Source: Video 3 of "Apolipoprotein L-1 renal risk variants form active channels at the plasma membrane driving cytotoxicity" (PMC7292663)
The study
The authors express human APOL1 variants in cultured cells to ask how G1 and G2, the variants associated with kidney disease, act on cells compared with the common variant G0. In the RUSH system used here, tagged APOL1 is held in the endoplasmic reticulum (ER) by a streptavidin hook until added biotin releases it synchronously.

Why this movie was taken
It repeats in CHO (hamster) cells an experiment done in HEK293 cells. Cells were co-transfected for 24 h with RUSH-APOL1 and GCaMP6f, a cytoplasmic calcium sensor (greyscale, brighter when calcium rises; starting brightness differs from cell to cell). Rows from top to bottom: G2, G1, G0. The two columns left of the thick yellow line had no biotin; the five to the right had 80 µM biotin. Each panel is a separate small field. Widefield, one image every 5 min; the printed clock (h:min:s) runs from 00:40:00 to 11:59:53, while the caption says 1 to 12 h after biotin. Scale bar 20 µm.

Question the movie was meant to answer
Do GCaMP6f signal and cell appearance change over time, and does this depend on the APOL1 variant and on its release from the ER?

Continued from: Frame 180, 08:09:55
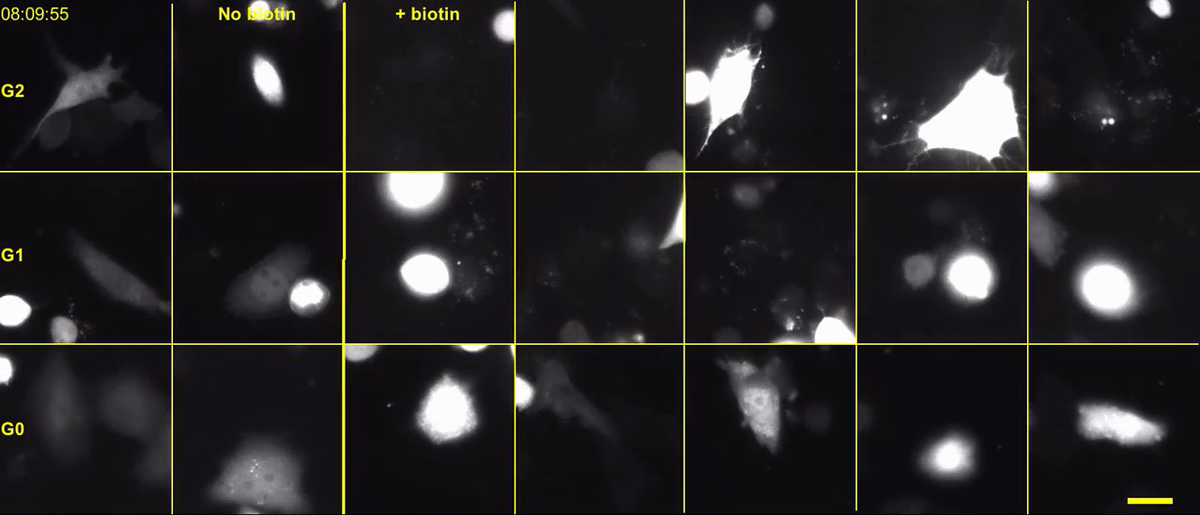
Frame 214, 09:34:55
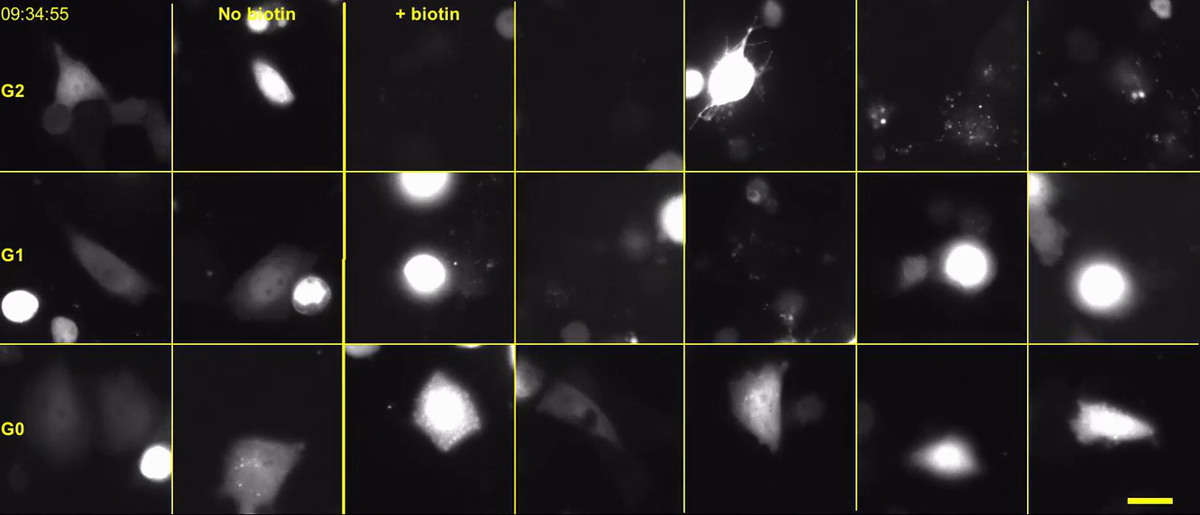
The last spread G2 cell completes the sequence from calcium overload to rupture, about two hours after it saturated. Its adhesions fail first: by 08:25 to 08:35 the retreating margin is drawn into strands and loops, probably retraction fibres and membrane still stuck down. By 08:50 large round blebs bulge out, as expected where pressure lifts membrane off a weakened cortex. One frame later, at 08:55, body and blebs are dim ghosts of the same shape scattered with specks; by 09:05 only specks and a faint round patch mark the former footprint, and they persist to 09:35. Loss of sensor within 5 min, in place, is lysis rather than floating away.

The spiky G2 cell gives up its long tail and contracts to an oval between fibres, and the pointed G1 cell cut off by its field's edge rounds between 09:15 and 09:35. The G1 spheres persist, so time to rupture varies widely.

Released G0 cells still spread and reshape. One bright, rounded G0 cell at a field edge dims by 09:20; recovery, leakage or movement are all possible. Unreleased G2 and G0 cells reshape without overload; a bright round cell merely drifts in beside unreleased G0 cells.

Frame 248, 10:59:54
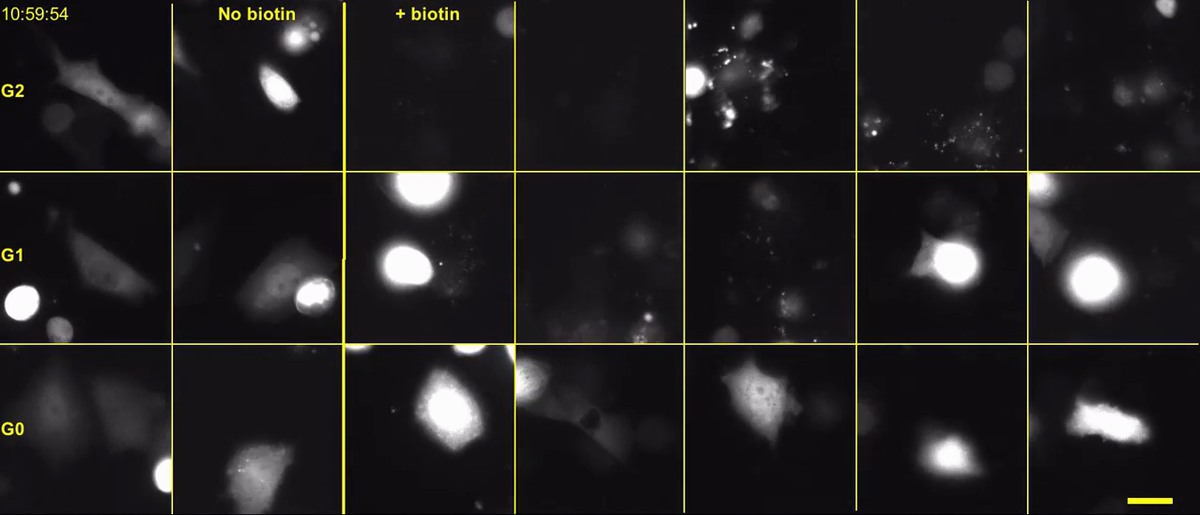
The spiky G2 cell, overloaded with calcium for hours, finally ruptures. It swells between its fibres by 10:00, pushes out large round blebs by 10:15, is dim and mottled at 10:25 and by 10:30 only a faint central patch ringed by bright fragments. Those fragments probably resealed around trapped sensor while the main body leaked, so this is lysis in place. A dim G2 cell at a field edge saturates by 09:45, turns ragged at 10:00 and is gone by 10:10, a much faster course, though movement could contribute. The newly rounded G1 edge cell is a dim disc at 09:40 and gone by 09:45, which fits leakage in place.

Two G1 spheres stay round and saturated, while a third becomes oval. Dim cells beside two of them spread, so living next to an overloaded cell is not itself lethal.

Released G0 cells still reshape without ballooning. A saturated body at one G0 field edge, present from 10:35 to 10:50, probably drifted past. An unreleased G1 cell flares to saturation at 09:40 and is back at baseline by 09:45, so cells holding G1 in the ER can still clear a large calcium load. An unreleased G2 cell elongates without overload, but an already bright one above another breaks into small spheres, so some death occurs without release.

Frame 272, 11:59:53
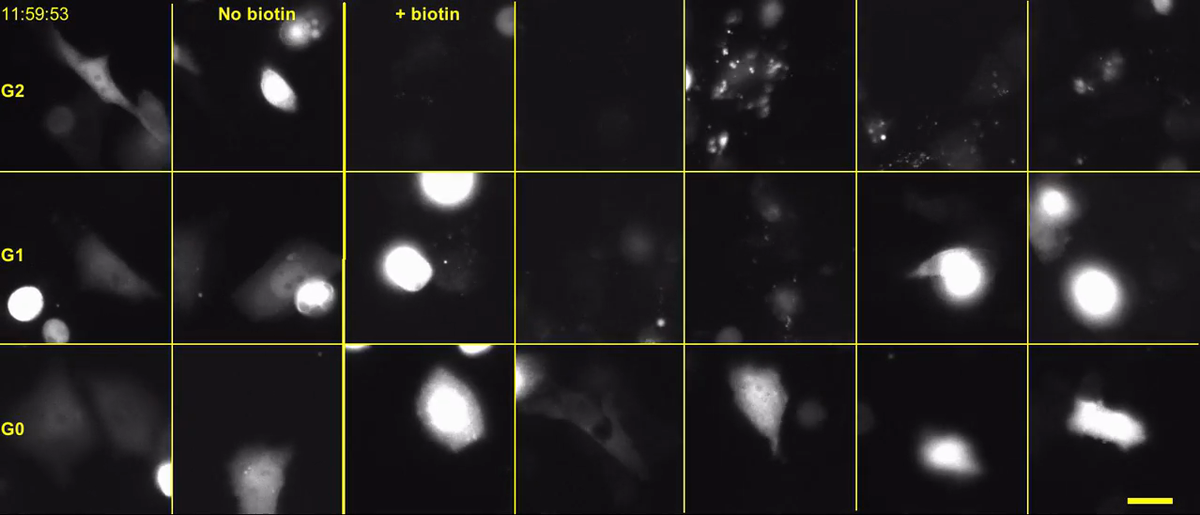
Few released G2 cells are left to fail, so this last hour mostly separates remains from survivors. Fragments of the spiky G2 cell stay where it lysed, suggesting sealed vesicles that still hold sensor. A barely visible G2 cell at a field edge flashes at 11:40 and is back to its faint starting level by 11:45: a brief calcium rise that it cleared, so not every released G2 cell has failed. The saturated cell at another G2 field edge shrinks to a sliver by 12:00, probably by moving out.

The G1 spheres remain saturated for another hour. They have kept their sensor, so loss of calcium control and membrane rupture are separable steps. A dim neighbour tapers into a tail but does not saturate.

Released G0 cells keep their shape and motility: one draws in its sides and extends a narrow tail, without ballooning. An unreleased G2 cell thins into a spindle and flashes once, at 11:35, recovering by 11:40. Across these selected fields, sustained overload followed by swelling and lysis occurs mainly in released G2 and G1 cells, consistent with variant APOL1 acting after it leaves the ER; channel activity itself was not measured.

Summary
Resting cells keep cytosolic calcium low by pumping it out, and here human APOL1 is held in the ER until biotin frees it. At 00:40 most cells were spread and intact. Released G2 cells began to lose calcium control from about 01:25, with one saturating GCaMP6f by 01:35. Clear G1 failures followed by 02:10, and new ones appeared for hours. Overload probably means calcium entry outran the pumps, perhaps through APOL1 channels at the surface. Failing cells usually pulled in, blebbed or rounded and appeared to swell. Many then lost their sensor, often within 5 to 10 min and leaving specks or a ghost in place, which fits membrane rupture: G1 from about 04:05, G2 from about 04:20. The last spread G2 cell saturated around 06:55 to 07:15 and lysed at 08:55. By 12:00 the main cells were gone from all five released G2 fields, whereas three G1 fields kept saturated spheres. Released G0 cells mostly stayed attached and kept reshaping, and one cleared a large calcium flash at 03:30 within 5 min.

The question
Partly, with a clear direction. After biotin, G2 and G1 cells go from sustained calcium overload to rounding, apparent swelling and often lysis (03:25, 05:30, 07:20, 08:55). Nearly all released G0 and unreleased cells do not, so the outcome depends on both variant and release. What differs is failure to recover: unreleased G2 and G1 cells also flash, even to saturation (09:40), but return to baseline. Loss of sensor as lysis is supported by the paper's HEK293 movie, where similar spheres that lose GCaMP6f leave DRAQ7-stained nuclei. Limits remain. Each condition has few, selected fields, and expression per cell is unknown. Saturation hides large rises, and several G0 cells are bright throughout. One released G0 cell surged and vanished by 01:20, some unreleased cells were bright and round from the start, and one broke up late. Five-minute widefield GCaMP6f images cannot show APOL1 location or channel activity, or firmly rank G2 against G1. Nor can they show the calcium source: a HEK293 study of G1 argues that sodium and potassium flux triggers ER calcium release (PMC10904047), while podocyte killing requires APOL1 to reach the surface (PMC10866943).

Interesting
1. Overload and rupture are separable. One G2 cell lysed about two hours after saturating, whereas G1 spheres stayed saturated for almost ten. Membrane repair or volume control may set survival time. The difference is clear, its cause unknown. Test: image propidium iodide entry with cell volume, and add osmotic protectants or block repair.

2. Touching cells fail independently. In the G1 trio, two cells saturated by 03:10, but the third only near 07:10, even though all three had flashed together at 02:10 and recovered. APOL1 dose or arrival time probably sets onset. I am fairly confident that contact is insufficient, less so about dose. Test: image tagged APOL1 at the surface alongside calcium in each cell.

3. That third G1 cell became a smooth oval before its calcium surged. Sodium entry and swelling might precede overload, or it might have detached for other reasons. This is tentative, from one cell. Test: combine sodium, voltage and calcium sensors at faster intervals, and remove external calcium or sodium separately.

